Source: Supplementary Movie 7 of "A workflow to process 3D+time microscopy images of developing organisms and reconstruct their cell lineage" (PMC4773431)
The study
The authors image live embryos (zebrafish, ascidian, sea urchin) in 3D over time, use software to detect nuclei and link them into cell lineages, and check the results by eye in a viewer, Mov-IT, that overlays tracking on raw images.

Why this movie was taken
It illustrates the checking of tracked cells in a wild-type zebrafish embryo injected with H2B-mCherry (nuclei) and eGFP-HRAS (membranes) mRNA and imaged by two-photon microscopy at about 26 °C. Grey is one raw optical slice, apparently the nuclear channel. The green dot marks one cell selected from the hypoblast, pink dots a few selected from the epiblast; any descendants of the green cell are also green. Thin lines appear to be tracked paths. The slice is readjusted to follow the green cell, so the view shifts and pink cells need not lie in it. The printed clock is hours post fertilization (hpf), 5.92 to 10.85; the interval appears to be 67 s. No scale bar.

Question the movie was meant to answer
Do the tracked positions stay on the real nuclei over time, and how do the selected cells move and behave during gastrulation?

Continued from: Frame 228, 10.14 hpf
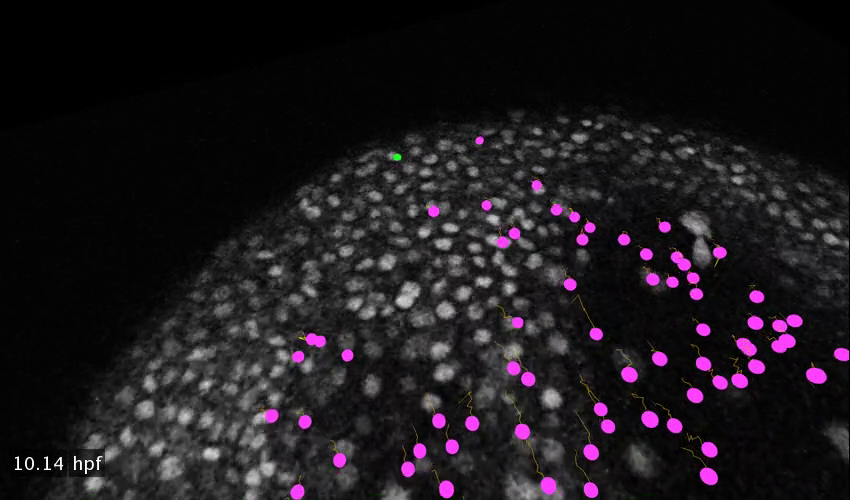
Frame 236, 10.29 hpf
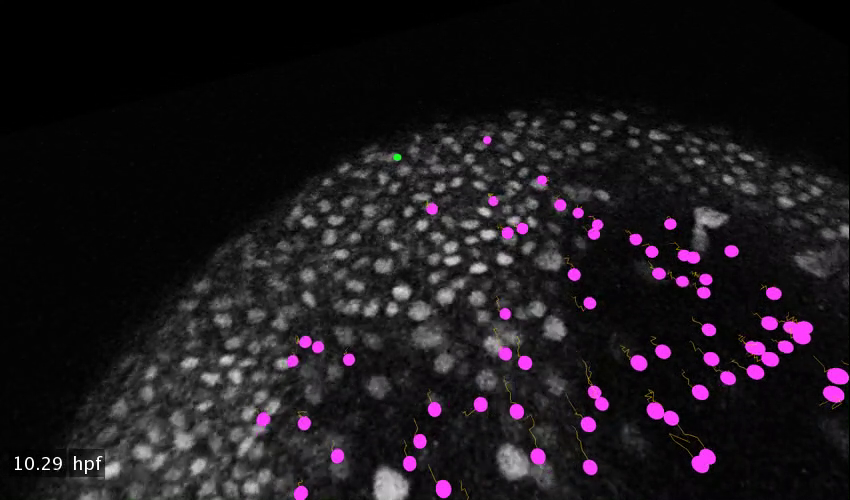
The yolk surface and overlying epiblast continue their late drift relative to the hypoblast cell, but the shared motion is now splitting by region. Epiblast cells along the nucleus-rich strip move mainly back toward the hypoblast cell's level, while those farther out over the yolk shift mostly sideways, much as the dumbbell yolk syncytial nucleus does. The near group edges the opposite way, so the whole field widens slightly. The hint of convergence I noted at 10.14 hpf is therefore not sustained, although spreading in this view may be perspective.

The slice cuts deeper into the yolk layer. Two very large syncytial nuclei sharpen nearest the viewer by 10.24 hpf, another appears beyond the dumbbell, and smaller nuclei of the strip fade there. The dumbbell's lower lobe also dims, again a depth effect.

Far-group markers crowd and overlap, and one outer marker abruptly becomes a pair at 10.29 hpf; division or a cell entering view could explain it. One epiblast track near the strip ends by 10.27 hpf, without evidence of death. The hypoblast cell remains single.

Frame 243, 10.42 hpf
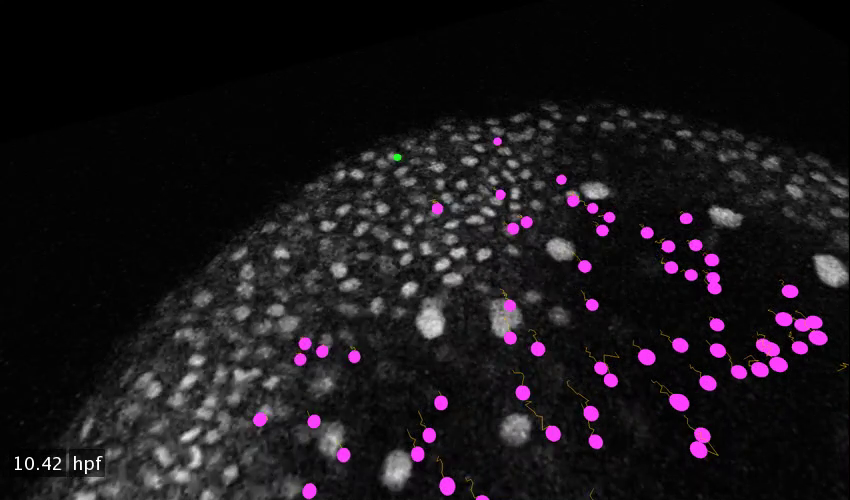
The yolk syncytial layer proves to extend beneath the nucleus-rich strip. As the slice drops, mainly between 10.35 and 10.39 hpf, small nuclei at the strip's near end give way to two large syncytial nuclei, and others sharpen along its far flank. This part of the strip therefore lies directly over the yolk, as mesendoderm should, though its axial identity remains a guess. The dumbbell's lower lobe fades, leaving a compact oval nucleus, which favours two neighbouring nuclei at different depths over one lobed nucleus.

Epiblast cells beside the strip and the yolk nuclei below them again shift back together toward the hypoblast cell's level, consistent with movement of that followed cell, which stays single. The near group barely moves, so the field shows no convergence.

In the far group, a touching pair separates into a file with two neighbours, possible intercalation, but another pair merges into one apparent marker, so depth crossing remains as likely. One epiblast track ends by 10.39 hpf, without evidence of death.

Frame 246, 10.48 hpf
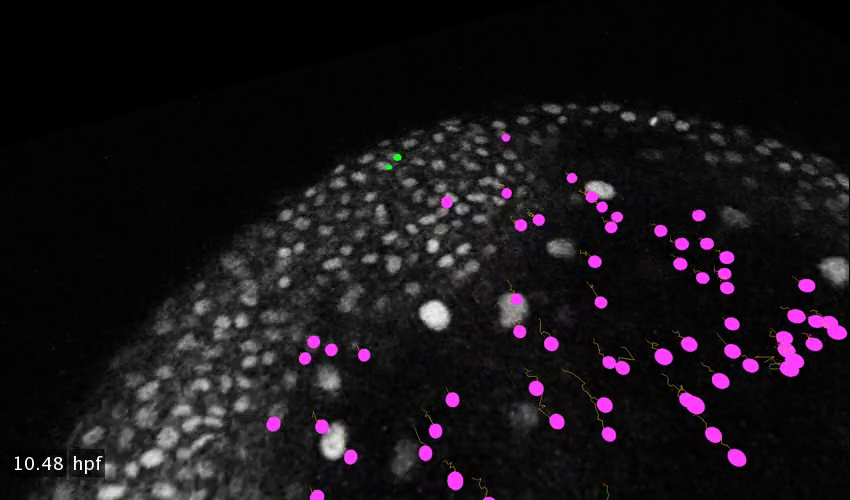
The hypoblast sister lost near 9.1 hpf probably returns to the slice. A nucleus close to the followed cell comes into focus from about 10.39 hpf, and a second hypoblast marker breaks through over it, as a sliver at 10.44 hpf and a clear dot by 10.46 hpf, about one nuclear diameter away. Because the nucleus was there before its marker, and no mitotic figure precedes it, this looks like a cell surfacing rather than a division at that moment. A daughter of an unseen second division below the slice is not excluded. If it is the sister, the two cells have stayed near each other for about 3.5 h of migration.

An unmarked nucleus at the tissue's far edge becomes a small, bright body by 10.46 hpf, probably condensed mitotic chromosomes. One outer epiblast marker also becomes an overlapping pair, possibly by division or by surfacing. Its neighbouring touching pair separates in one step, more like a detection or linking error than cell migration.

Some yolk syncytial nuclei sharpen while others fade, so the slice shifts again; otherwise the epiblast and yolk surface continue their shared drift.

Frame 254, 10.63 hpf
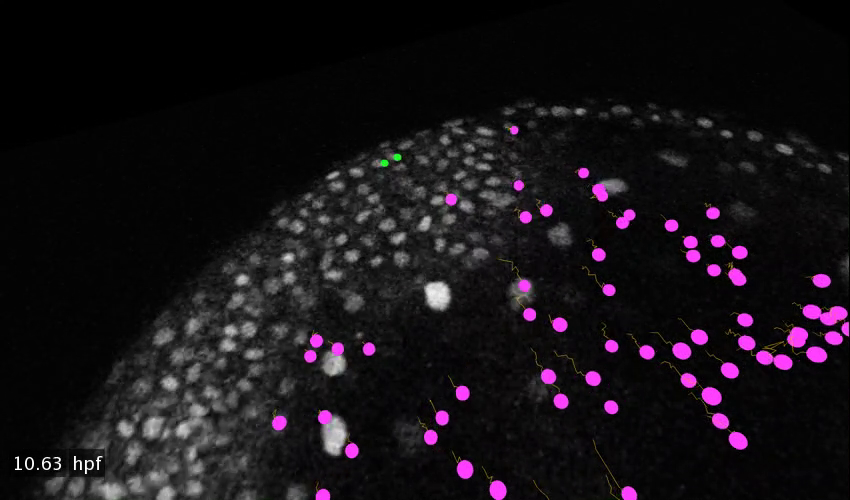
The two hypoblast markers persist as a close pair, still about one nuclear diameter apart, each over its own nucleus, so the second marker's appearance was not a momentary detection error. Their orientation shifts only slightly and they do not disperse, as expected of neighbours moving together, most likely the sisters of the earlier division.

An unmarked cell at the far edge divides. Its condensed body, bright until 10.50 hpf, is replaced at 10.52 hpf by two small bright bodies on either side of its former place, probably separated chromosome sets. One fades within a minute or so while the other stays compact and slowly dims, so they probably lie at different depths.

The epiblast continues its shared drift with the yolk surface: a bright yolk syncytial nucleus and nearby epiblast cells all shift back toward the hypoblast pair's level. In the far group, an overlapping epiblast pair opens steadily after 10.54 hpf to more than twice its spacing, as sisters could. A neighbouring touching pair instead jumps apart in one step between 10.50 and 10.54 hpf, and zigzag tracks farther out look equally artificial, so linking is probably unreliable there. Two other pairs close until they overlap, without the whole field narrowing. Several yolk syncytial nuclei dim, probably because the slice shifts again.

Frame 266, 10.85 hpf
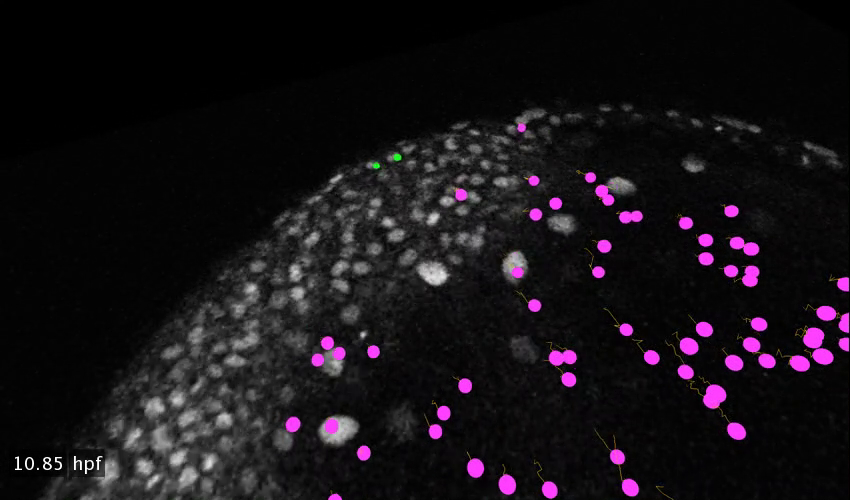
The two hypoblast cells drift slightly apart: after holding about one nuclear diameter, their spacing rises unevenly from about 10.69 hpf, ending roughly half as wide again. They are most likely the sisters of the early division, side by side once more, and this small change could be local rearrangement, though a change in depth would look the same. They now lie close to the rim of the tissue, with open yolk filling much of the slice, so these cells have probably crossed the animal region and begun down its far side.

The yolk surface and epiblast also slip past each other locally. Two bright yolk syncytial nuclei beside the nucleus-rich tissue shift back toward the hypoblast pair's level about twice as far as nearby epiblast cells, and one epiblast marker passes from its nucleus's upper part to its lower edge. Parallax or a changing slice may contribute. Movement of the followed cell therefore need not explain all the drift.

One epiblast trio closes up while a file collapses as two members overlap, so lasting intercalation remains unshown; two tracks end without evidence of death. An unmarked nucleus in the dense tissue forms a compact bright bar at 10.81 hpf, probably in mitosis.

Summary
In zebrafish gastrulation, germ layers form and slide past one another over a yolk whose surface layer is syncytial. At 5.92 hpf the selected hypoblast cell lay at the inner side of the blastoderm, and the track drawn ahead of it ran inward over the yolk. From about 6.5 to 9.3 hpf, selected epiblast cells moved coherently past it, fitting hypoblast migration toward the animal pole beneath a slower or oppositely moving epiblast. The hypoblast cell probably divided near 6.96 hpf, where its track forks. One daughter was hidden below the slice until 7.50 hpf, travelled beside her sister, sank below it near 9.1 hpf and probably returned near 10.45 hpf. Between 9.31 and 9.51 hpf the outward sliding ended, and the epiblast drifted sideways and back toward the hypoblast cell's level. From about 9.6 hpf, large, probably yolk syncytial nuclei often shared this drift, suggesting slowing or turning of the followed cell, with local slip by 10.85 hpf. Unmarked cells divided visibly near 7.54, 10.00 and 10.52 hpf. Sustained narrowing of the epiblast, expected from convergence, was not seen.

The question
Partly. The hypoblast tracks appear to follow real nuclei: the followed marker keeps beside one nucleus, and the sister's marker fades and reappears over nuclei visible in the slice, near 9.14 and 10.44 hpf. For the epiblast, accuracy is less clear, because most cells lie off the slice. Epiblast markers on yolk nuclei at 10.85 hpf probably reflect projection, and jumps and zigzag tracks at 10.48–10.63 hpf suggest local linking errors. Markers that appear suddenly are often cells surfacing through the slice, so they do not by themselves show division. The layers' relative behaviour is fairly clear: epiblast cells projecting over the yolk side at 5.92 hpf are largely beyond the hypoblast sisters by 8.75 hpf, and they move together. Absolute speeds and intercalation remain unresolved.

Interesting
First, a migrating hypoblast cell probably divides near 6.96 hpf without its daughters dispersing, so mesendoderm may proliferate without losing collective guidance. I am fairly confident of the division from the forked track, less so that the marker returning near 10.45 hpf is the same sister. Checking the three-dimensional lineage against raw nuclei and membranes, then blocking division and measuring migration, would test this.

Second, the shift in relative motion near 9.4 hpf could mark slowing of the hypoblast as it passes the animal region. A companion movie, apparently of the same embryo, shows the hypoblast crossing the middle of the view near 9 hpf and then advancing about half as fast by 10 hpf. In other work the prechordal plate, the leading axial mesoderm, migrates from the shield to the animal pole (PMC4339552); whether this cell belongs to it is unknown. Recomputing all velocities in an embryo-fixed frame would separate the layers' movements.

Third, probable yolk syncytial nuclei share the epiblast's drift, then slip past it by 10.85 hpf, perhaps reflecting changing mechanical coupling. My confidence is low, since parallax could contribute. Labelling yolk nuclei separately and tracking both populations in three dimensions, with and without disrupting the yolk cytoskeleton, would test it.

